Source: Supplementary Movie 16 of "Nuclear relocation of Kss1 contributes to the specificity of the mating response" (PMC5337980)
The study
The author films living Saccharomyces cerevisiae (W303 background) given mating pheromone, and asks how the location of Kss1 in the cell relates to signalling, gene expression and cell behaviour.

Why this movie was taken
It is the reference strain (yMS12) in a set of four that compares normal Kss1 with Kss1 carrying two added nuclear localization sequences, each with or without the MAP kinase Fus3. Here Kss1 has no added sequence and FUS3 is present. Three panels show the same field: brightfield (left), Kss1 tagged with Cherry (red, middle; display range 100-1,500), and qVenus made from the FIG1 promoter, a reporter of mating-specific gene expression (yellow, right; display range 100-10,000). Alpha-factor (final 1 µM) is added at time 0. The printed clock runs from -10 to +280 min; 30 frames, about 10 min apart. 40X oil objective, 30 °C. No scale bar is visible in the frames shown.

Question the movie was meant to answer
What happens, if anything, to cell shape, budding, the Kss1 signal and the FIG1 reporter signal after pheromone is added, and when?

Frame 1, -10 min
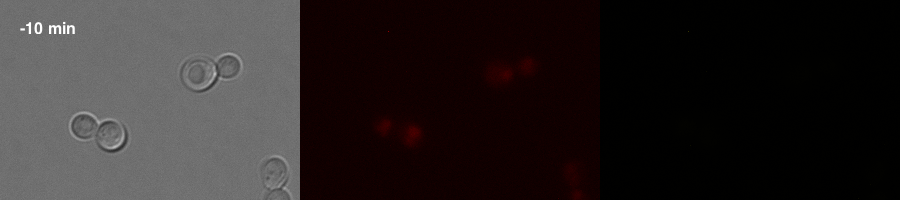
These are haploid budding yeast, presumably MATa because they are to be challenged with alpha-factor. In such cells, pheromone binds the receptor Ste2 and frees Gβγ, which recruits the scaffold Ste5 and drives the cascade Ste11, Ste7, then the MAP kinases Fus3 and Kss1. From other work, these kinases relieve Dig1/Dig2 repression of the transcription factor Ste12, while Fus3 also acts through Far1 to arrest cells in G1 and orient growth into a mating projection. FIG1 is a strongly induced mating gene, so its qVenus reporter reads the pathway's transcriptional output. With both kinases present and Kss1 unmodified, this strain sets the baseline for asking whether Kss1's location matters.

Ten minutes before pheromone, the cells are in vegetative growth: they are round to oval, with no projections, and sit in pairs of a larger and a smaller cell. Kss1-Cherry is concentrated in one compact patch per cell, over a weaker cell-wide signal. The patch is probably the nucleus, where inactive Kss1 is known to bind Ste12: in the large upper cell it lies beside the round vacuole, and in the study's wild-type movie with a nuclear marker, unstimulated Kss1-YFP is nearly three times brighter in the nucleus than around it. No such marker is present here, so some Cherry could be vacuolar, and the patches cannot tell us whether nuclei have divided. The FIG1 reporter is essentially undetectable, even close up, so the mating program is off, or below this wide display range.

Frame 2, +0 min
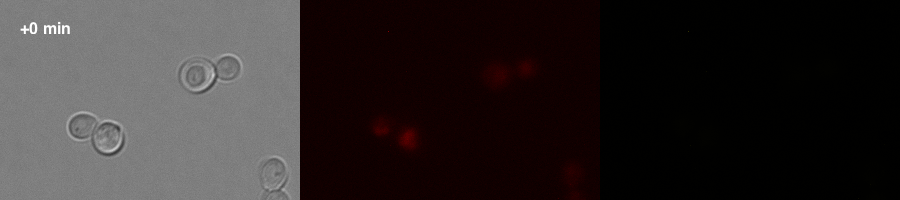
The cells are still in their vegetative state as alpha-factor goes in, so this frame works as a second baseline. The two complete pairs remain attached and rounded, with no mating projection. The larger partner of the lower pair now has a small dark notch at its outer edge, absent 10 min earlier. It is probably an emerging bud, in which case this cell passed Start before pheromone arrived. The small partner of the upper pair looks very slightly larger, which would fit continued daughter growth, but the difference is too small to separate from a focus change.

Kss1-Cherry stays patchy, but its baseline is not perfectly steady: signal in the budding cell is about 30% brighter than 10 min earlier, and the patch in the large upper cell looks more diffuse. Pheromone has had almost no time to act, so focus is the likelier cause, and later changes of this size should not be over-read. The FIG1 reporter stays undetectable. In other work at the same dose the MAP kinases become active within a few minutes, but FIG1 promoter output follows some 30 min later (PMC5916086), so a dark reporter at time 0 says nothing yet about whether the pathway has fired.

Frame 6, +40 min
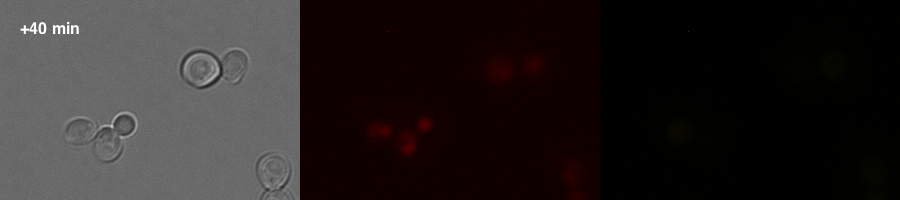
The unbudded cells are switching on the mating program, while one cell finishes a division cycle it had already entered. In the lower pair, the notched partner carries a distinct bud by +10 min that keeps enlarging, so it had probably passed Start before pheromone could arrest it. Its reporter stays near background, consistent with the known block of Ste5 signalling by Cln-CDK. Its unbudded neighbour, the small cell of the upper pair and the edge cell show faint FIG1-qVenus from about +30 min, clearer at +40, the delay reported for this promoter (PMC5916086); the large upper cell follows at about +40. The small upper cell elongates, then narrows to a tip by +40, probably a young mating projection formed by polarised growth.

In the study's wild-type movie, the nuclear excess of Kss1-YFP falls from nearly three-fold to about two-fold within 3 min of pheromone. No matching drop is clear here, so some of the lasting Kss1-Cherry patches may be Cherry in vacuoles. That fits the bud: signal reaches into it as a streak at +20, then forms a separate patch there, which is early for nuclear division but suits vacuole inheritance.

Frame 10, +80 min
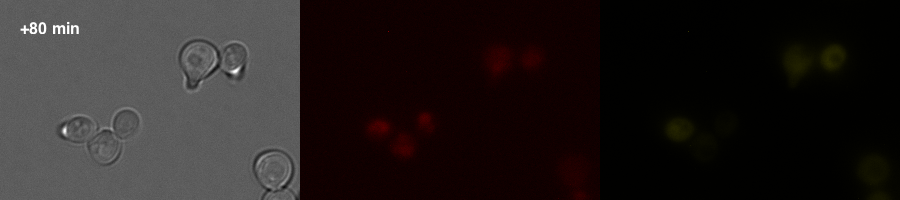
The cells that responded first now put the mating program into polarised growth and stronger gene expression. The large upper cell, nearly round at +40, forms a point by +50 and a narrow, necked projection by +70 to +80. Its small partner and the unbudded cell of the lower group also sharpen to tips. Growth is presumably focused by Cdc42 and actin-directed secretion, with no partner gradient needed. FIG1-qVenus rises steadily in all three; the large cell lags but is clear by +80. The edge cell also brightens without a distinct projection, so transcription and shape change are not tightly coupled in time.

The bud grows to about four-fifths of its mother's diameter, and both show only faint reporter from about +60 to +70. This fits release from the CDK block as they finish the cycle, though separation is not resolved. I see no new buds, consistent with G1 arrest.

Kss1-Cherry shows no relocation shared by all cells. In the mother and its bud the brightest Cherry sits in a qVenus-poor compartment by +70 to +80, and at +60 the mother's patch lies over a clear round vacuole. Free qVenus should enter the nucleus, so much of this Cherry is probably vacuolar.

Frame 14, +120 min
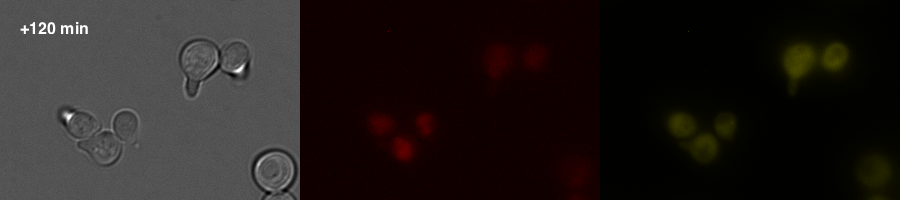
The pair that was dividing when pheromone arrived now joins the mating program, some 35 to 45 min behind its neighbours. The mother sharpens on one side from about +90 to +100 min and has a clear tapered projection by +120, while its former bud narrows more modestly, with a small tip at the end. FIG1-qVenus climbs in both over the same interval, nearly matching the early responder beside them. This strengthens the delayed-entry reading: both have probably reached G1, where Cln-CDK no longer blocks Ste5, although their separation is still unresolved.

The large upper cell lengthens its projection slowly. Its reporter rises fastest and catches up with its small partner's, so it started later rather than responding weakly. Its qVenus fills the projection, showing continuous cytoplasm. The edge cell stays round yet roughly doubles its reporter, so it keeps transcribing mating genes without a projection. I see no new buds.

Kss1-Cherry nearly doubles in the mother between +60 and +120, rising over several frames. The brightest part stays in the qVenus-poor compartment, so vacuolar build-up of Cherry is a likely part of it. Kss1 synthesis could also rise, and no relocation is shared by all cells.

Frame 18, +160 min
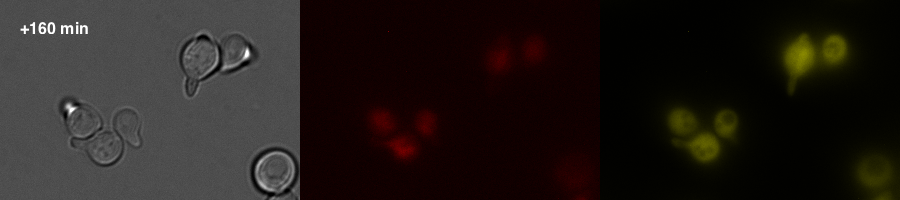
The large upper cell now redirects its polarised growth: its first projection hardly lengthens, while the opposite side sharpens from about +140 min and carries a short, blunt protrusion by +160. This is probably a second mating projection. In other work, yeast held in uniform pheromone without a partner often abandon one polarity site and build another. A bud after adaptation is the alternative, but its tapered start and the cell's still-rising FIG1-qVenus make that less likely. Its small partner's tip swings about 50° round the cell between +110 and +150; its polarity site may be drifting along the cortex, or the cell may be pivoting.

The late-entering pair keeps catching up in shape. The mother lengthens its projection into a narrow, round-ended extension, and its former bud makes a clear curved projection by +140. The mother's reporter overtakes that of the early responder beside it, which gains only about a third, so order of entry does not set final output.

The edge cell stays round, with reporter around a dim interior, probably a large vacuole. Kss1-Cherry is brightest in the mother, still within its qVenus-poor compartment at +160, which again points to the vacuole rather than to a signalling site.

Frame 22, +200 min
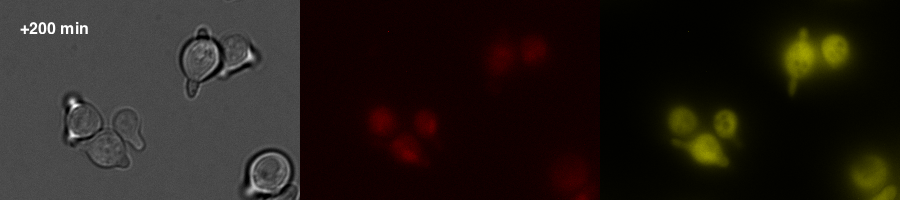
The mother in the lower group now also switches polarity sites, so sequential projection is not peculiar to the large upper cell. Its first projection stops lengthening, while the opposite side bulges by about +180 min, sharpens by +190 and carries a blunt tapered tip at +200, about 100 min after its first projection began. Cdc42 and secretion have probably moved to a new site while pheromone signalling continues. The edge cell finally polarises too: it thickens on one side from about +170 and carries a tapered process at +200, probably its first projection.

The large upper cell extends its second outgrowth into a short necked knob by about +180, then barely changes it. The knob stays narrow rather than swelling, which favours a projection, though a slow bud is not excluded.

FIG1-qVenus levels off in the large cell after about +180, while its small partner nearly matches it. The mother gains strongly, the early responder only about a quarter, and the edge cell about 70%, as it polarises. Kss1-Cherry changes place in the mother and its former bud: from about +170 to +180 its brightest part lies with bright qVenus instead of in the qVenus-poor compartment. Less vacuolar Cherry, or more in nucleus or cytoplasm, could explain this; cell thickness and focus may contribute.

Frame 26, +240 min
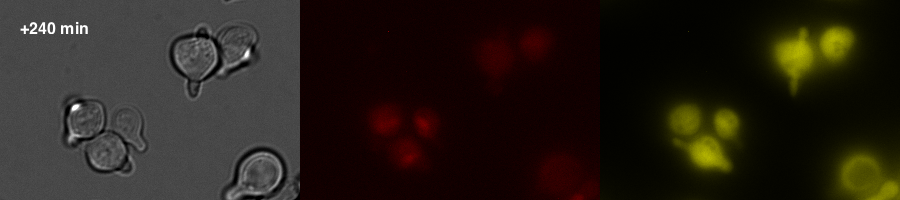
The cells keep moving their polarity sites, and the large upper cell now probably starts a third. Its two existing projections barely lengthen, while the flank between them broadens from about +220 min and forms a distinct shoulder by +240, roughly 100 min after its second site appeared. Its small partner also widens away from its first tip at +230 to +240, probably at a second site. Repeated switching would fit continued pheromone signalling with no partner to stabilise Cdc42 at one spot; a broad early bud is not yet excluded.

The edge cell, which stayed round for about three hours, lengthens the tapered process first seen at +200. The mother's second outgrowth becomes a short knob and then stalls.

FIG1-qVenus gains about 15 to 20% in the upper pair and about 25 to 30% in the lower group, so only the upper pair is nearing a plateau while polarity continues to change. Kss1-Cherry patches shift between frames and look more diffuse in the upper pair, where focus could contribute; the edge cell's large vacuole excludes both Cherry and qVenus, so vacuolar Cherry is not general. There is no shared relocation with the new growth.

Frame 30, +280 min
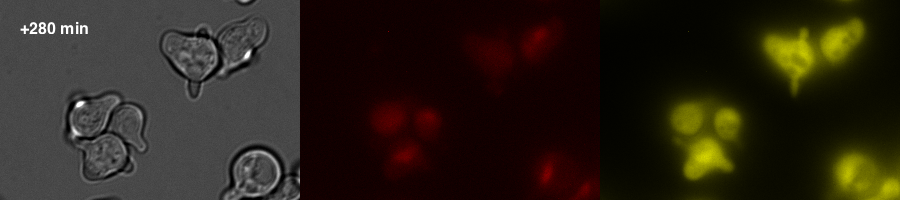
Polarity switching is now widespread, with four cells growing broad, tapered lobes at new sites. The large upper cell extends its +240 min shoulder into a blunt lobe with no bud neck, so a third mating projection is now favoured over an early bud. Its small partner confirms its second site with a steadily lengthening extension. The mother in the lower group bulges away from both older projections by about +260 and has a clear third lobe by +280. The early responder beside it sharpens from +250 and makes what is probably its second projection, while the former bud keeps its single curved one. Older projections barely grow, as if secretion had been redirected.

FIG1-qVenus is nearly flat in the upper pair, still climbs by about 15 to 20% in the mother and early responder, and rises most in the edge cell. No new buds appear, consistent with sustained pheromone signalling and G1 arrest.

Kss1-Cherry becomes a bright streak in the edge cell from +270. The streak lies beside the large vacuole, within bright qVenus, so it is probably nuclear or cytoplasmic rather than vacuolar. Cherry also elongates in the small upper cell. Focus could contribute, and there is no relocation shared by all cells.

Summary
Alpha-factor binds its receptor and, from other work, drives Fus3 and Kss1 to activate Ste12, while Fus3 and Far1 arrest cells in G1 and steer growth. Before pheromone, the cells are rounded, with FIG1-qVenus undetectable. Unbudded cells show faint reporter from about +30 to +45 min, and most start projections between about +40 and +80. One cell is probably starting a bud at 0, carries it clearly at +10 and enlarges it first; mother and bud become faintly reporter-positive at about +60 to +70 and shape projections from about +90 to +120, some 35 to 45 min late, fitting a Cln-CDK block on Ste5 that lifts as the cycle ends. No new bud is evident afterwards, consistent with G1 arrest. Projections then stall and growth moves elsewhere: the large upper cell starts a second site at about +140 and a third by +240, and the lower mother follows at +180 and +260. Reporter nears a plateau in the upper pair after about +200 to +240, but the lower group gains roughly another 45 to 55% between +200 and +280. Kss1-Cherry stays patchy; its mean signal drifts up in most cells, without a relocation shared by all.

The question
The movie answers clearly for shape and reporter, and partly for budding and Kss1. FIG1-qVenus is absent at -10 and 0, faint at +40, clear by +80 to +120 and high by +200. Projections are plain at +80 and +120, and new sites at +160, +200 and +280. One early bud (emerging at about 0 to +10) is the only one that I can make out; G1 arrest is inferred, because no cell-cycle marker was imaged and few cells are in view. In the study's wild-type movie with a nuclear marker, Kss1-YFP partly leaves the nucleus within 3 min of pheromone, its nuclear excess falling from nearly three-fold to about two-fold. That exit is not resolved here, with frames 10 min apart, vacuolar Cherry and no nuclear marker. By late times Cherry is about twice as bright in the small upper cell and the early responder but only about a third brighter in the large upper cell; because that cell has much qVenus and the smallest rise, bleed-through cannot explain it. A single strain cannot show whether Kss1's location matters.

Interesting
Two cells build three outgrowths in turn, about 100 min apart or somewhat less in the lower mother. This could reflect Cdc42 sites that lose stability without a partner or gradient. I am confident of the sequence, less so of the mechanism. Test: image a Cdc42-GTP reporter or Bem1, comparing uniform pheromone with gradients.

Transcription and shape uncouple in the edge cell, which shows reporter from about +30 but carries no distinct projection until about +200. It could be slow to establish polarity, perhaps because of size or cycle stage. Confidence is moderate: it is one cell, partly at the field edge. Test: follow many cells with polarity and Whi5 markers.

Kss1-Cherry is probably partly vacuolar in the mother and bud: signal enters the young bud as a streak at +20, and the brightest Cherry fills a qVenus-poor compartment from about +70 to +140 in the bud and +160 in the mother. Afterwards it lies mostly with bright qVenus, and in the edge cell the late streak sits beside the vacuole. Turnover of the fusion could leave stable Cherry early on, with fresh nuclear or cytoplasmic Kss1 dominating later. I am fairly confident of the early pattern and unsure of the cause of the switch. Test: add vacuole and nuclear markers, delete PEP4, and blot for free Cherry.

